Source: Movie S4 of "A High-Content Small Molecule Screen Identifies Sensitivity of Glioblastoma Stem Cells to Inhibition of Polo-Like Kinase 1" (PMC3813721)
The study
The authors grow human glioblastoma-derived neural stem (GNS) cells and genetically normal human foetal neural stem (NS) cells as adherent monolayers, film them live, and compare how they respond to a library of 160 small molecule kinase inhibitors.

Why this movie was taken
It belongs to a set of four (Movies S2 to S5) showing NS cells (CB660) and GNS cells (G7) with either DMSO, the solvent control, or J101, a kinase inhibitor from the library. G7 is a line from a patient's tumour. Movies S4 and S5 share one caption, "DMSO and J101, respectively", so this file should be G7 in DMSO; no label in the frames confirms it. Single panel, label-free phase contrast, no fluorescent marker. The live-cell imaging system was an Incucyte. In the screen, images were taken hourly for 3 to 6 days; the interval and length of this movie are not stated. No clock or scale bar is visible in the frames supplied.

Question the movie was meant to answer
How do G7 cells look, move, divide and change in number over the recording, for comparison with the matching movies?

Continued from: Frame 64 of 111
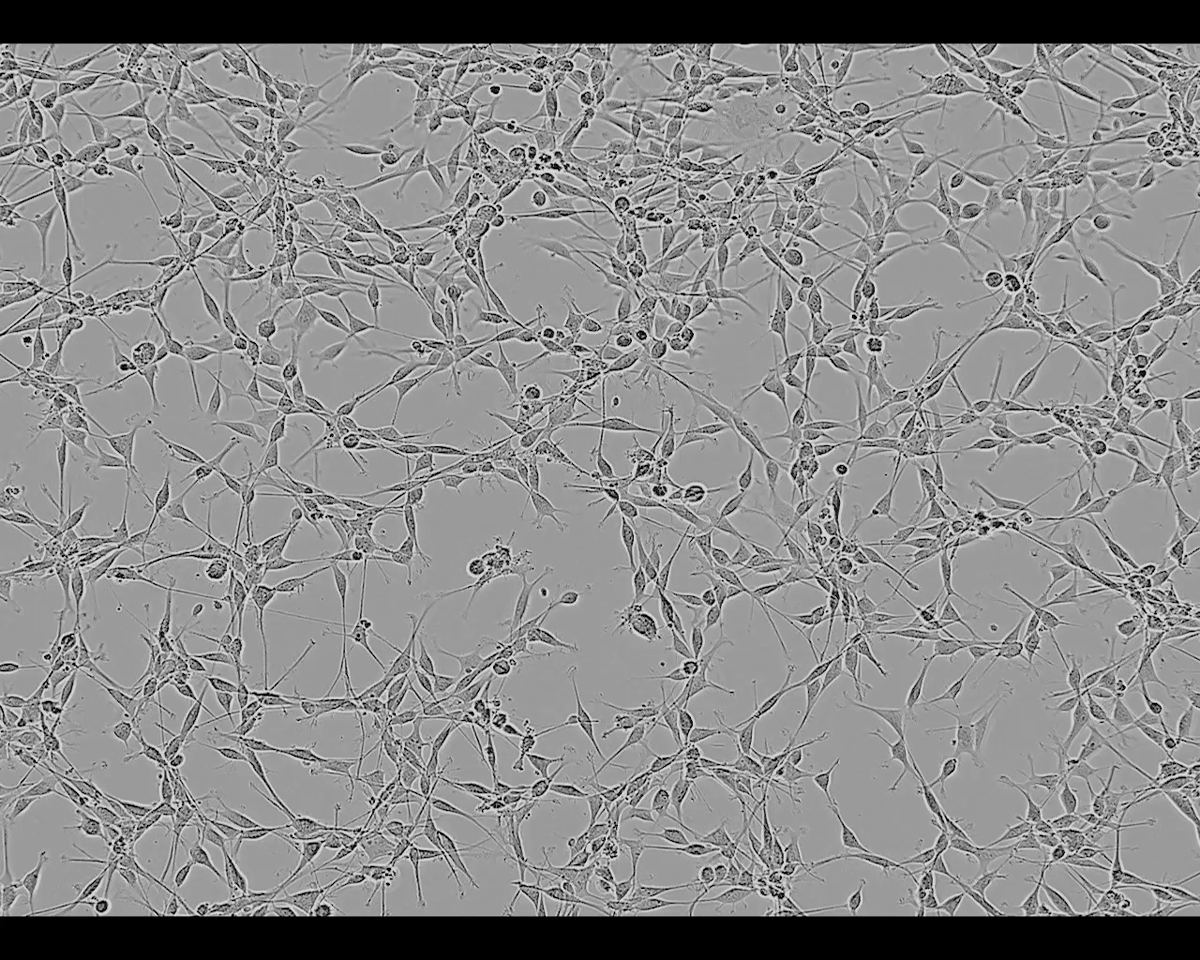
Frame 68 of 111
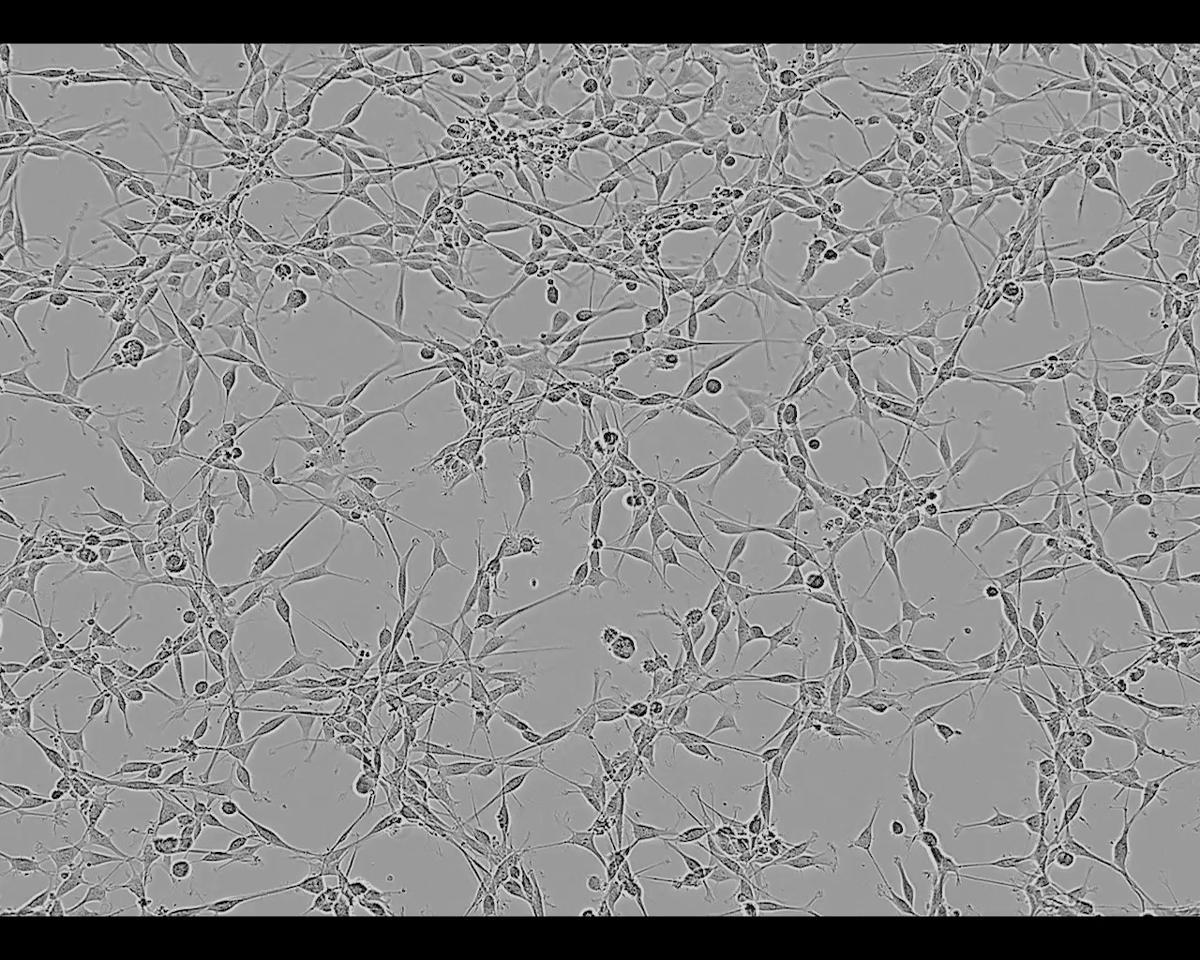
The large round cell beside the central gap gives up its brief attachment. It rounds up again with a bright rim, now alone as the neighbouring strand pulls away, and ends with a smaller granular body against it. Its adhesions therefore seem weak and reversible, perhaps because it is stressed, enlarged or held up in or after mitosis; no daughters have appeared.

Nearby, the granular cluster in the left-hand clearing stays with a cell bearing short, spiky processes and ends smaller near the clearing's edge. This favours remains sticking to a live cell, though partial fragmentation is possible. The top-centre node spreads into a wider patch of granular bodies, so death or collection of remains continues there.

Just left of centre, cells gather into a dense tuft, probably through renewed traction along shared processes. The plate-like cell cannot be traced to daughters, although rounded pairs still appear. Most cells remain spread, and cell density does not visibly change.

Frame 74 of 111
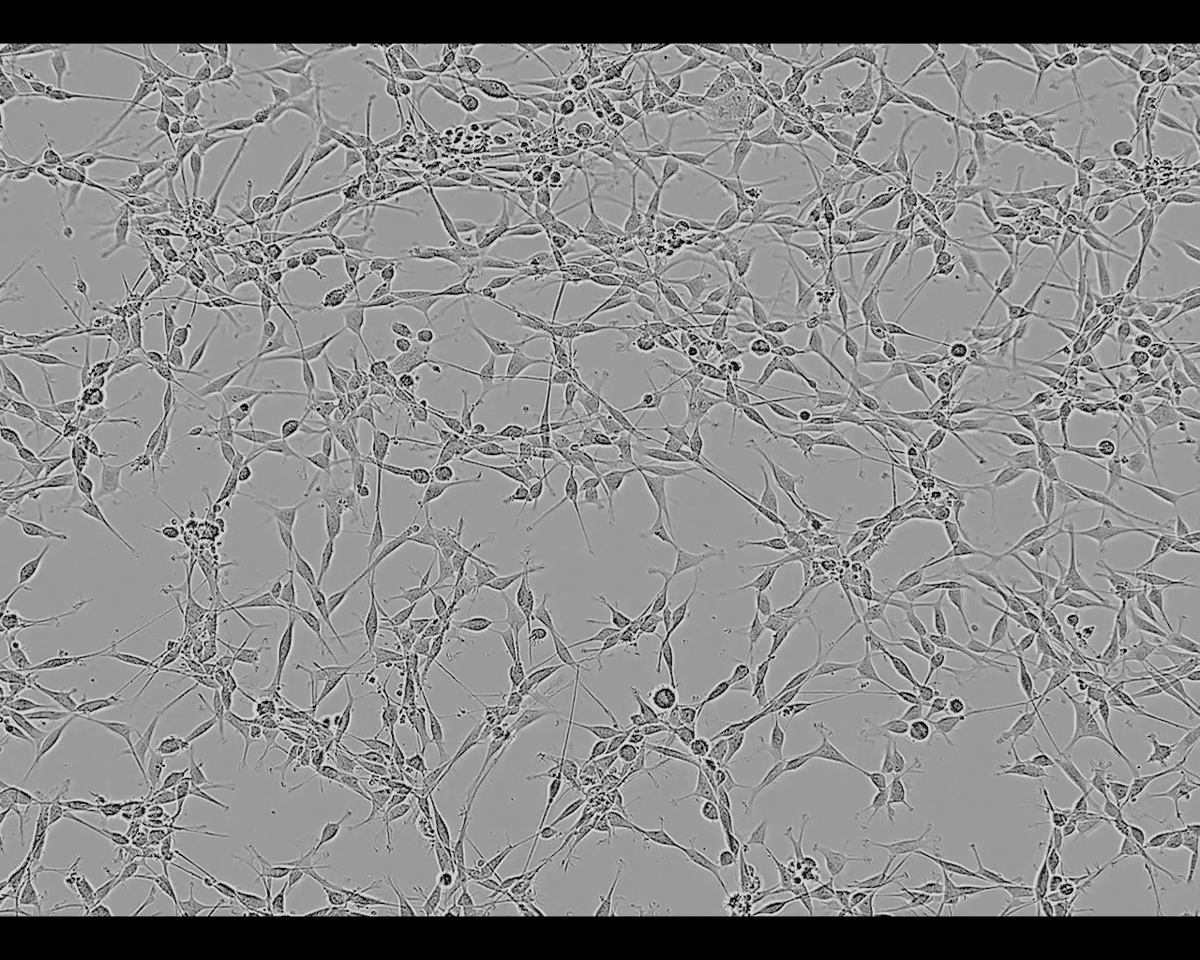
The cells bridge the central gap and then withdraw from it, so their contacts form and fail within three recorded images. A strand first reaches down into the gap and thin spindle cells span it. The link then breaks, leaving a band of cells above, a small cluster below and open substrate between. A taut bundle still joins the upper band to the granular node on the right, which suggests that actomyosin pull between anchored cells outlasts some adhesions and breaks others. The dense tuft left of centre also loosens, so it was temporary.

What is probably the large round cell leans against the strand below the gap, then stands out again as round and bright-rimmed, without its granular companion or any visible daughters. It looks intact, and partial attachment between spells of rounding argues against one continuous mitotic arrest, so abnormal enlargement or stress seems likelier. A second large cell, near the left edge, behaves alike: it rounds up with a bright rim and several clear compartments, also without daughters, so the first is not unique.

Granules persist at the top-centre node, and a compact clump now marks a left-hand strand, so remains keep collecting. Close round pairs suggest division, but net growth over this interval is not evident.

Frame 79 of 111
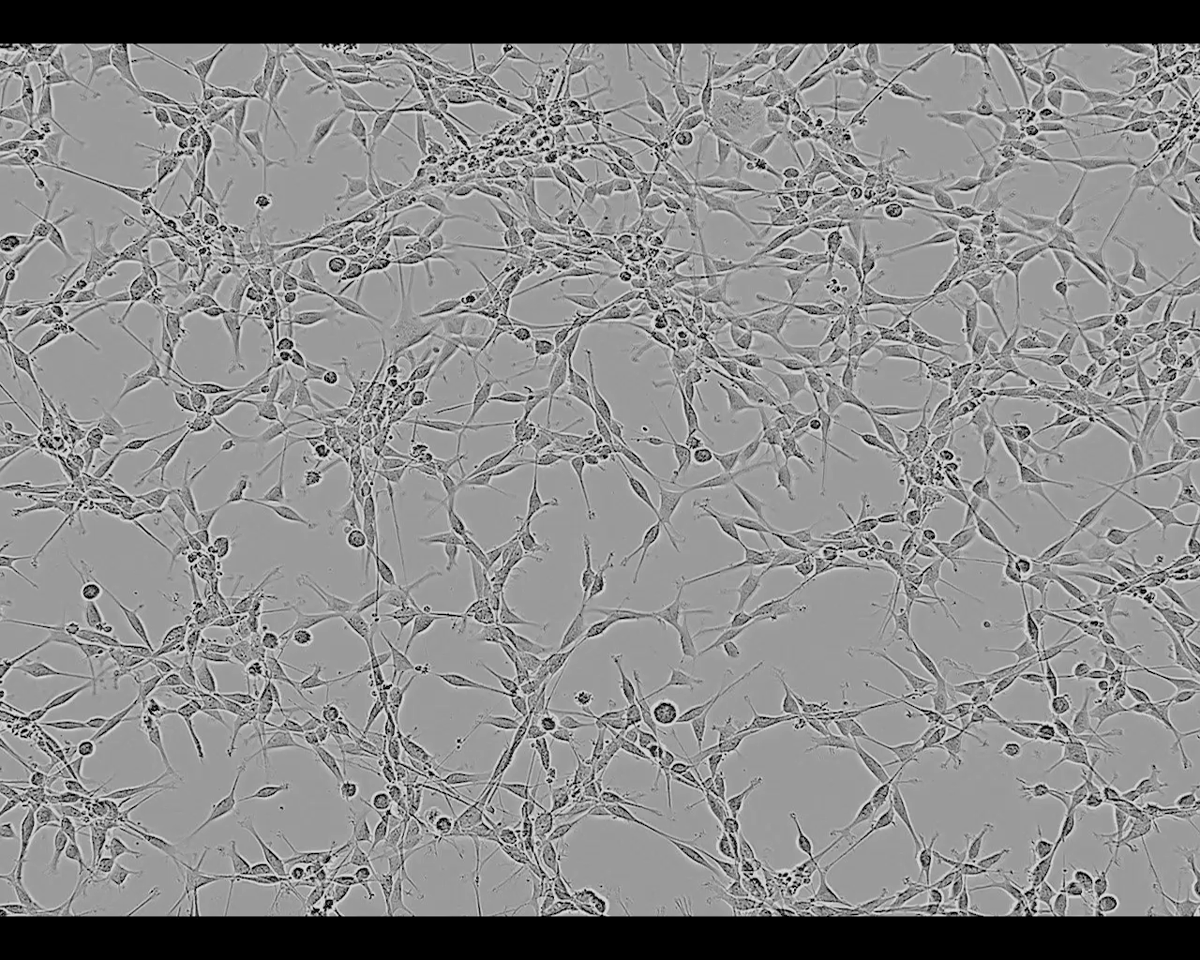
The cells first pull together into cables and then spread sideways from them, so the mesh cycles between tightening and branching. Left of centre, separate spindle cells condense into one long strand beside a new clearing. By the end the strand has thinned along its middle, a dense tuft sits at its upper end, and spread cells reach out from it. Shared traction probably gathers the cells until individual protrusions find open substrate again. The taut bundle to the right-hand node is gone, while a new chain branches into the central gap.

The top-centre remains are drawn out along an oblique strand of aligned cells, consistent with passive transport by live neighbours. The left-hand clump loosens.

The large round cell dims against its strand, then stands out bright-rimmed again without visible daughters, another turn of the same attach-and-round cycle.

Rounded cells are more numerous in the left-centre region, from division, loosening or death; net growth over this interval is not evident.

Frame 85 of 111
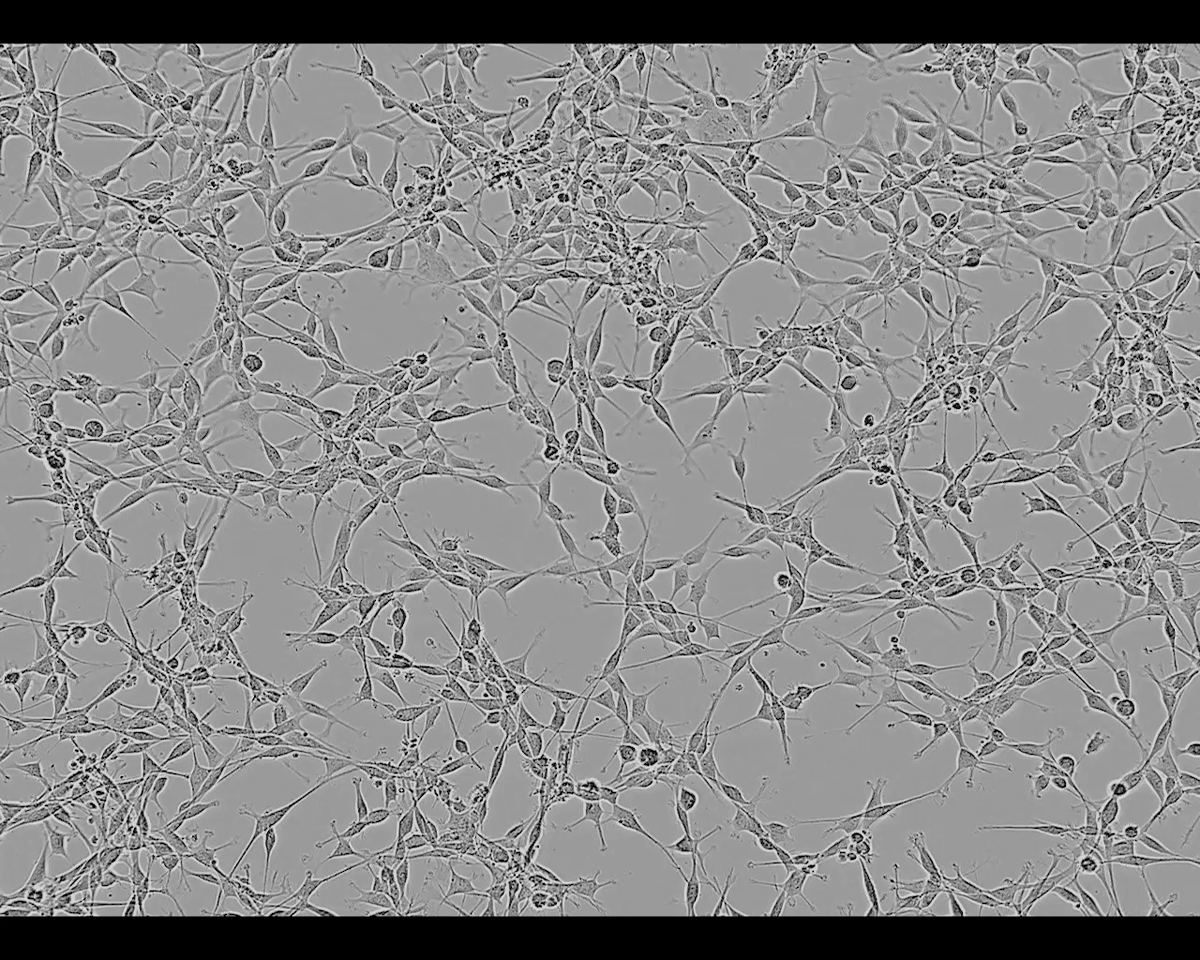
The cells re-align from one axis to another: the long vertical strand left of centre shortens and breaks up, while its tuft becomes the hub of a sideways cable. Below it, cells briefly form an arch across the open substrate, then withdraw, leaving a broader clearing between two clusters. Probably adhesions along the old strand fail while actomyosin pull aligns cells along the newly anchored direction.

Near the top centre, the large, thin, granular cell present from the first frame still stays almost in place while spindle neighbours stream around it. Its wide spread suggests strong adhesion and little polarity, perhaps a senescent, polyploid or more differentiated cell; phase contrast cannot decide.

What is probably the large round cell again dims and partly attaches, then rounds up; at the end a smaller, darker, more granular round cell is at that place with a small round body beside it. It may have contracted, or this may be a different rounded cell, so damage cannot be inferred. Granular remains now run down a descending strand from the top-centre node, consistent with cells carrying them. Cell density shows no clear change.

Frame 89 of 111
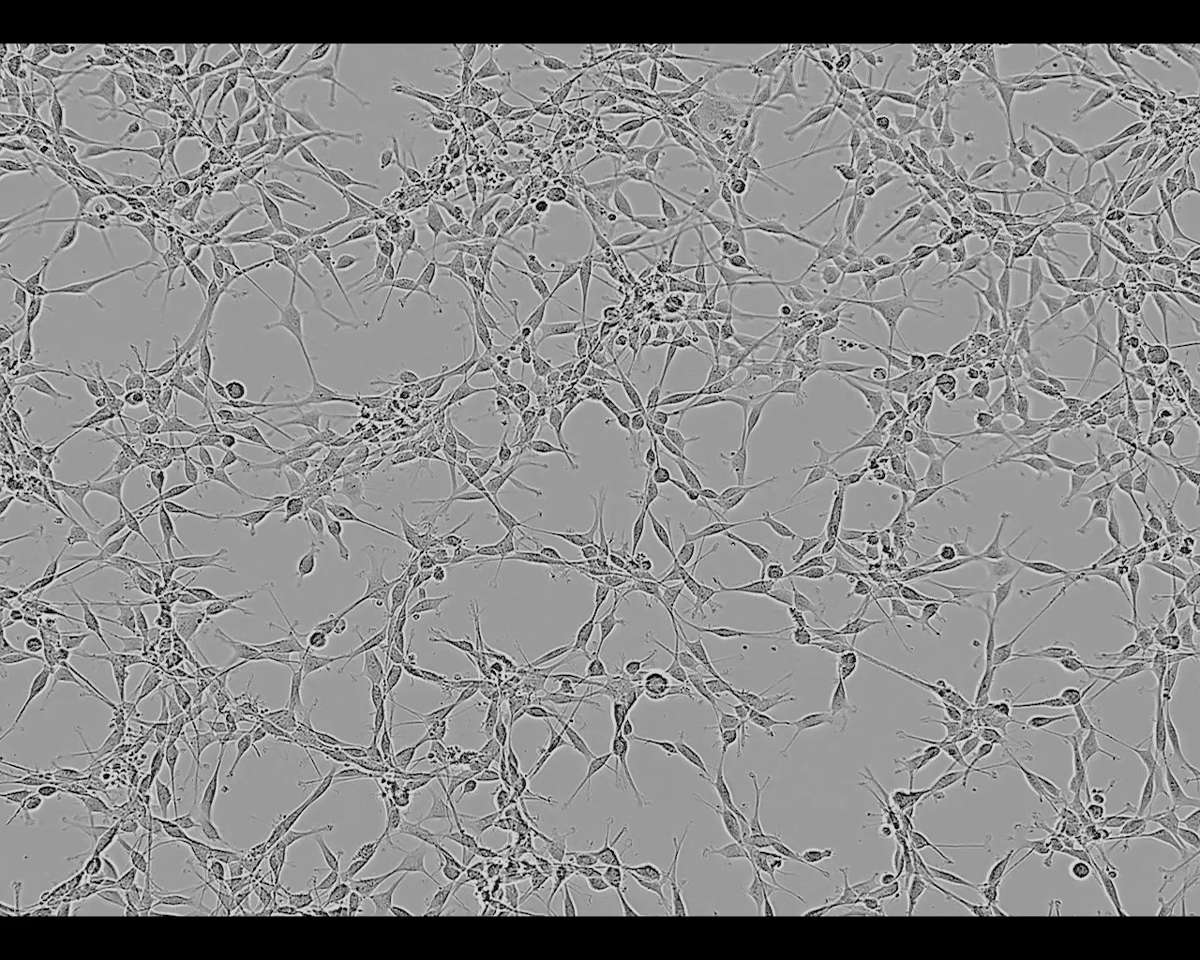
The cells are reconnecting the clearings they had just opened. Across the centre, a sideways strand forms above the lower clusters and holds while its cells exchange places, with a vertical chain tying it to the mesh above. In the lower-left clearing, spindle cells reach in from both sides and meet, cutting it in two, and others extend down from the upper cable. Leading processes probably catch neighbours there, then traction aligns the joined cells.

The remains near the top centre separate into an upper patch and a compact node with cells radiating from it, while granules gather in the left-centre cable. Convergent pulling probably sorts debris, though new deaths could add to it.

A dark round cell, still smaller than the large one I have followed, stands free and bright-rimmed at frame 87; by frame 89 a cell of the original large size rests against a strand there, intact and without visible daughters. It may be one cell that contracted and re-expanded, or the dark one may be a neighbour in mitosis. The large, thin cell near the top remains almost stationary. A rounded pair at the lower-left clearing may be dividing, but re-spread daughters cannot be traced.

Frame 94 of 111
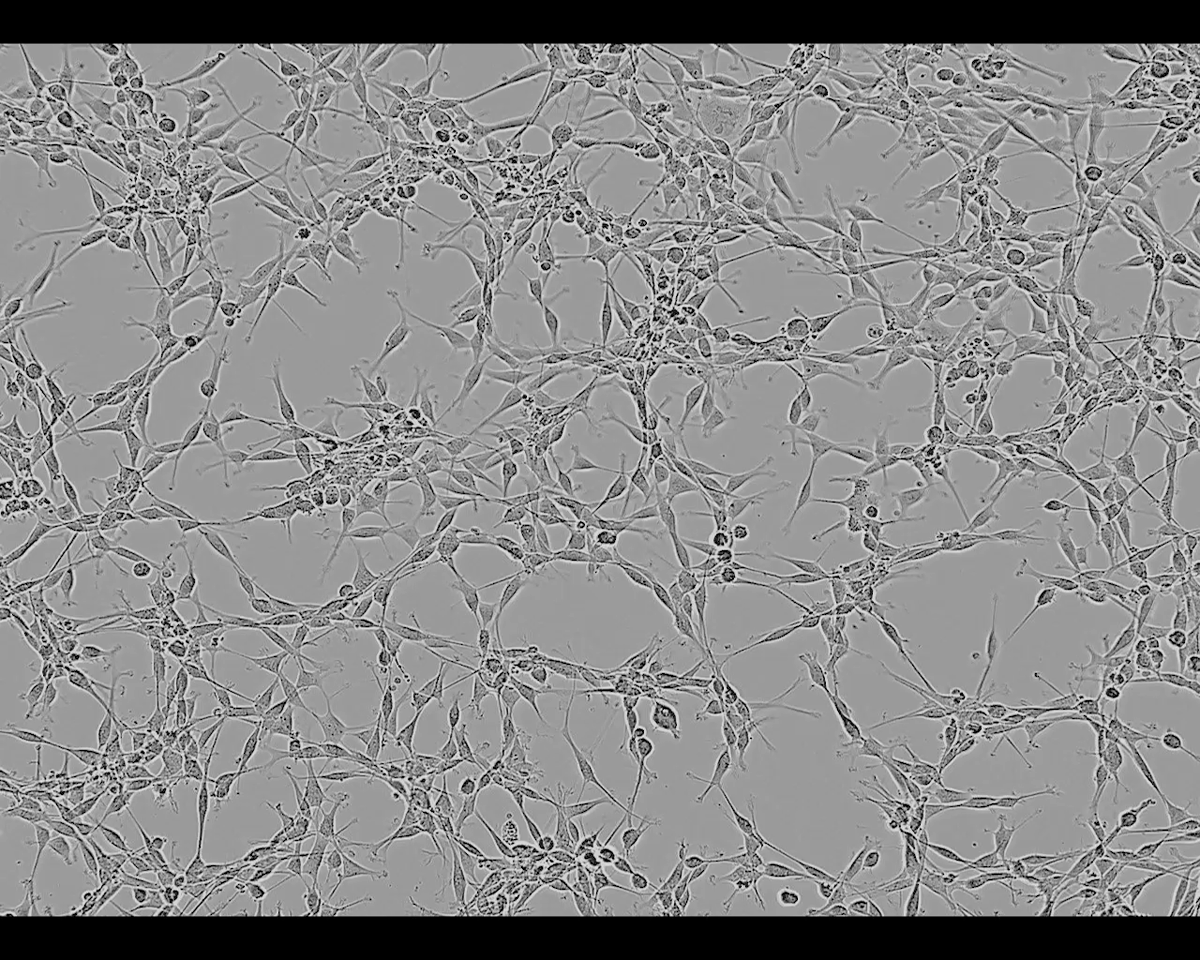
The cells are converting loose multipolar contacts into straight cables, probably under tension. In the left half, several short-process cells first spread into the space below the left-centre cable, then line up end to end in a long, curved strand. In the centre, the lower clusters join into a sideways cable beneath the older arching strand, enclosing a clearing. Shared actomyosin traction probably straightens cells once their processes connect, while weaker links fail: the thin bridge across the upper-left clearing disappears.

The compact node below top centre stays put, with cells now aligned downward from it, so it probably acts as a local anchor. The large, thin cell above remains nearly stationary.

What is probably the large round cell is round at first, then tapers to a point, suggesting partial reattachment or deformation; daughters are still not evident. The rounded pair I flagged cannot be traced to spread daughters. A stack of dark round cells right of centre could be dividing or dying, and an oval body packed with granules near the bottom resembles fragmentation. Cell density does not visibly change.

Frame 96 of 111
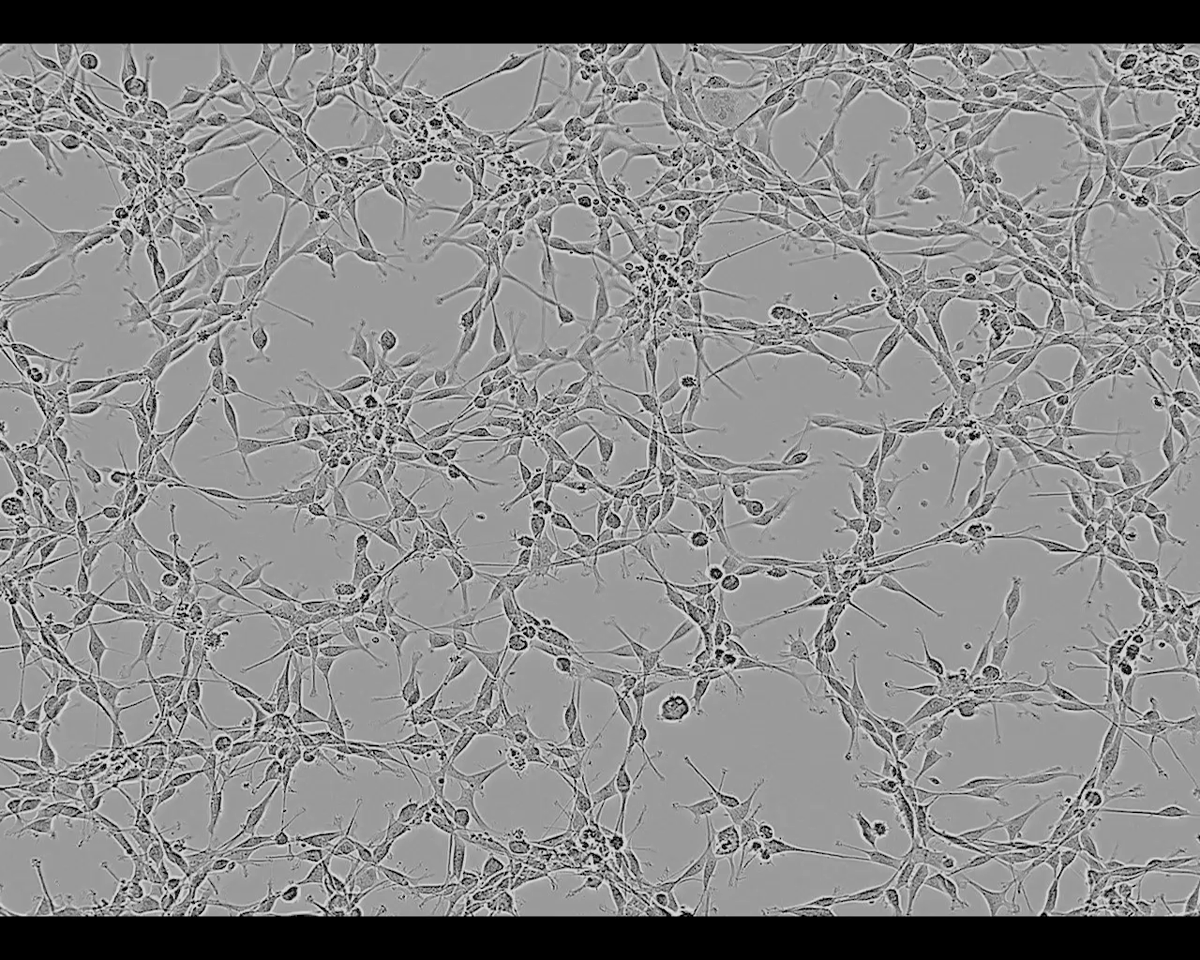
The cells lose many of the cables they had just built, returning to multipolar contacts between one recorded image and the next. The long curved strand in the left half breaks into spread cells with several short processes, and the arch over the central clearing loses its left side. The cable beneath that clearing becomes an oblique, branching chain. Left of centre, the sideways cable draws into a star-shaped node with cells radiating from it, so traction is probably redirected as some adhesions fail and others hold. The granular node below top centre and the large, thin cell above it barely move.

What is probably the large round cell loses its taper and again stands free, round and bright-rimmed, without visible daughters; its partial attachment was brief. Dark round cells remain right of centre without obvious fragmentation, so division stays possible but unproven. A granular cluster now lies among live cells above the earlier granule-packed body's position, either carried there or a separate death. Cell density does not visibly change.

